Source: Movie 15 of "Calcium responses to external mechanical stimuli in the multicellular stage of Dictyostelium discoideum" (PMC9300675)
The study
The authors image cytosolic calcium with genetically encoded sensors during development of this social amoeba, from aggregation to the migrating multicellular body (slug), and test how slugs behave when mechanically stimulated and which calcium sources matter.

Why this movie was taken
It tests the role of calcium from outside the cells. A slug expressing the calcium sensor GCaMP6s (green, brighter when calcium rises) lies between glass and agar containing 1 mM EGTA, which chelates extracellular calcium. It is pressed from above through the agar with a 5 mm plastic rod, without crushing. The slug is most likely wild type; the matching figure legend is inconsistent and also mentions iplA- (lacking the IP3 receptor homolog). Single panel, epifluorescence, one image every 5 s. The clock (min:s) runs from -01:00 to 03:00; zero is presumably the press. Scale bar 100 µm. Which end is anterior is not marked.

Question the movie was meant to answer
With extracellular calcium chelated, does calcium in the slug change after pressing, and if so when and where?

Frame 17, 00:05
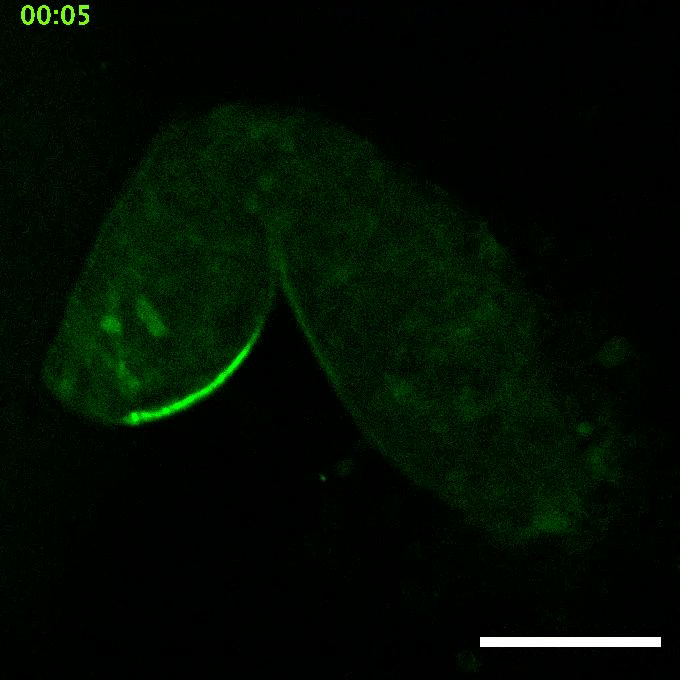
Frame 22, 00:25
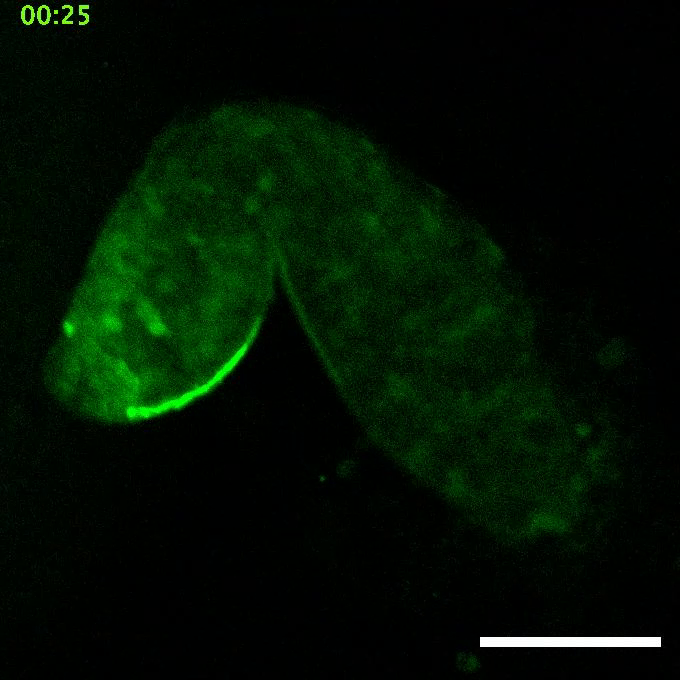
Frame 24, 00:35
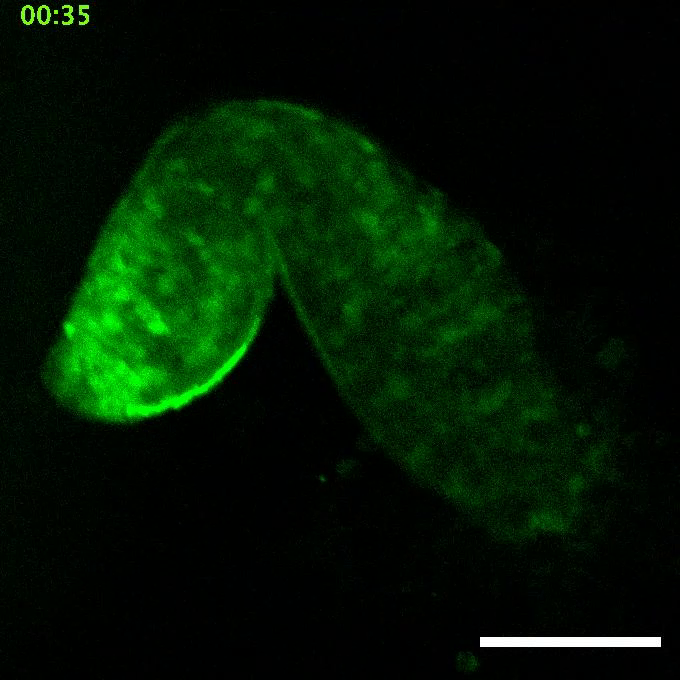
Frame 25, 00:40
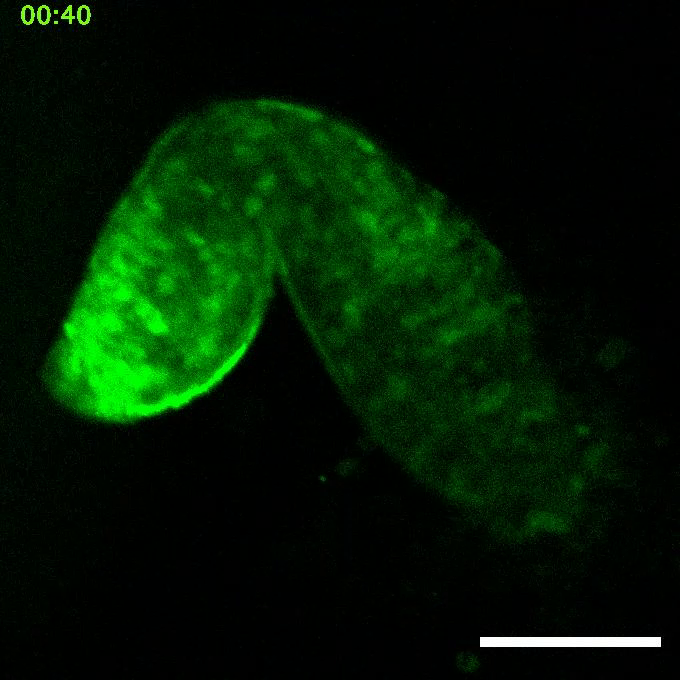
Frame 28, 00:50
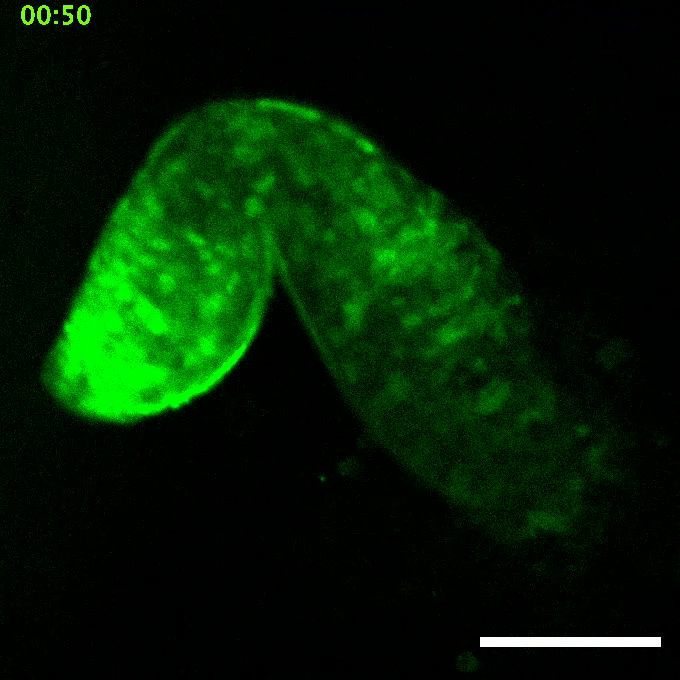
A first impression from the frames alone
Calcium rises late and for minutes under EGTA, some 10 s after the cells are visibly flattened. The slug is already wider at 00:05, yet GCaMP6s stays near that level until about 00:15, climbs through 00:50 and peaks around 01:00 in front. A stretch-opened plasma-membrane channel alone would be expected to raise calcium within a frame or two of deformation. The lag and slow climb therefore suggest an intermediate step, such as a released chemical messenger, second messenger production or regenerative store release. Slow entry of residual calcium that EGTA has not reached could also do it. The outline hardly changes during the rise, so flattening is not the source of the signal.

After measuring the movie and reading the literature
Late calcium rise after pressing is already published
With outside calcium chelated, a pressed slime-mould slug starts to brighten slowly within about 10 seconds of being flattened and peaks about a minute after the press; this is real, but the paper already plots it and explains it as slow release from stores inside the cells, and a shorter delay also occurs without the chelator.

Two tests the mechanism needs, a force record and an IP3 or store measurement, cannot be made from these movies. What can be checked is one slug on EGTA, pressed once.

In it, calcium does rise late. Between 00:00 and 00:05 the body widens from about 148 to 212 px in one arm and 149 to 194 px in the other; no consistent widening follows, though one width measure wanders by a few percent. Whole-slug fluorescence is 29.5 at 00:05, 32.3 at 00:15, 37.3 at 00:20 and 99.2 at its 01:05 peak. The wait is not silent: the front gains 2.2, then 5.6, then 15.5 units per frame against a pre-press scatter of 0.59, so this is a slow, accelerating start. Dark frames 11-16 and 59, duplicated frames and clipped peaks do not create it.

The reader's inference is partly supported. An intermediate step fits, but a delay also appears in the 1 of 1 comparable movie without EGTA: Movie 12 gains little by 00:10 and then jumps. There, widths still grew slightly while it brightened, so flattening may not have finished first. Between these single slugs, the one on EGTA climbs more slowly (10-90% in about 33 against 15 s) and peaks later (65 against 35 s).

The source paper plots this very slug in Fig. 5a,b and reports the effect in 13 of 13 slugs, with the peak moved from 25.0 to 67.7 s. Slugs lacking IplA, the IP3-receptor homolog, respond in 18 of 39 trials and early without EGTA, and in 0 of 13 with it. The authors infer fast entry plus slower store release and suggest IP3 as the reason for the delay. One of their own figures fits less well: an iplA- slug touching agar brightens only after about 40-60 s (Suppl. Fig. 6), under a different, gentler stimulus.

Residual calcium is weakened by 12-15 h on EGTA and the silent mutants. Intracellular cAMP stays flat in seven slugs. ATP fits poorly, being fast, influx-dependent and IplA-independent in amoebae; other ligands such as DIF-1 remain open. Single cells under load need outside calcium and Piezo.

A possible front-to-rear delay under EGTA did not hold up as EGTA-specific: Movie 12 shows a similar trend, and half-rise times show none that is significant. What remains new is only the outline measurement. The finding is real, ordinary and already published, and is scored low.

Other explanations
1. Slow entry of residual calcium past incomplete EGTA (about 10%). For: EGTA in the tissue was not measured, and the slug lies in liquid paraffin beneath the agar. Against: slugs developed 12-15 h on 1 mM EGTA agar and 0 of 13 iplA- slugs on EGTA responded. A small entry amplified by IplA is not excluded.

2. Load still growing until about 00:15 (about 6%). For: no force trace, and the authors say the stimulus could not be quantified; one width measure drifts by a few percent. Against: no consistent widening after 00:05.

3. Released messenger relayed between cells as the main cause (about 8%). For: earlier at the front, later behind, in both rod movies. Against ATP specifically: its known response is fast, needs influx and does not need IplA, although this was measured in amoebae, not slugs. Against cAMP: intracellular cAMP is flat in seven slugs (Suppl. Fig. 5); extracellular cAMP was not measured. DIF-1, whose calcium response does depend on IplA, remains open.

4. Stores or sensor state altered by long growth on EGTA (about 3% alone; possible contributor). Untested here and in the paper.

5. Flattening, focus or display artefact (about 1%). Against: static outline, flat right-hand background, region-by-region smooth rise and fall after frame 17.

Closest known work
Nearest: PMC9300675 (source, opened). Same slug, same delayed trace, same explanation. What is left as new is only the measurement that outline change ends by about 00:05 before most of the rise.

PMC7007555 (opened at passages): single Dictyostelium cells under load; a 20-25 s calcium rise, abolished by EGTA and dependent on Piezo. Differs: the slug response survives EGTA.

PMC5312093 (opened at passages): ATP response through TrpP, by influx, independent of IplA; DIF-1 response needs IplA. Amoebae, no mechanical stimulus in the calcium assay passages read.

PMC3919814 (opened at passages): PKD2 in shear-flow sensing; says IplA store release may matter when outside calcium is low. Same idea, but motility and not calcium timing.

PMC2658738 (not opened, abstract): ATP/ADP influx peaks at 2.9 s and needs outside calcium.

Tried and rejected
- My first draft contrasted a graded response under EGTA with a near-synchronous one without it. The further test does not support that contrast; withdrawn.
- Relative-threshold widths drift with brightness; replaced by fixed thresholds. Left-arm threshold 12 runs into background and was dropped.
- Movie 12 widths grow from about 147 to 160 px between 00:10 and 00:20, partly or wholly because the body brightens. So 'flattening finished by 00:05' is less secure in Movie 12 than in Movie 15.
- Landmark matching gave low correlations (about 0.2-0.65) and was not used.
- Brightness before against after the press was not used (dark frames 11-16).
- Early rear onset in the map comes from rises too small to time.
- Movies 13 and 14 use another stimulus and coarser sampling.
- One general search gave nothing relevant.

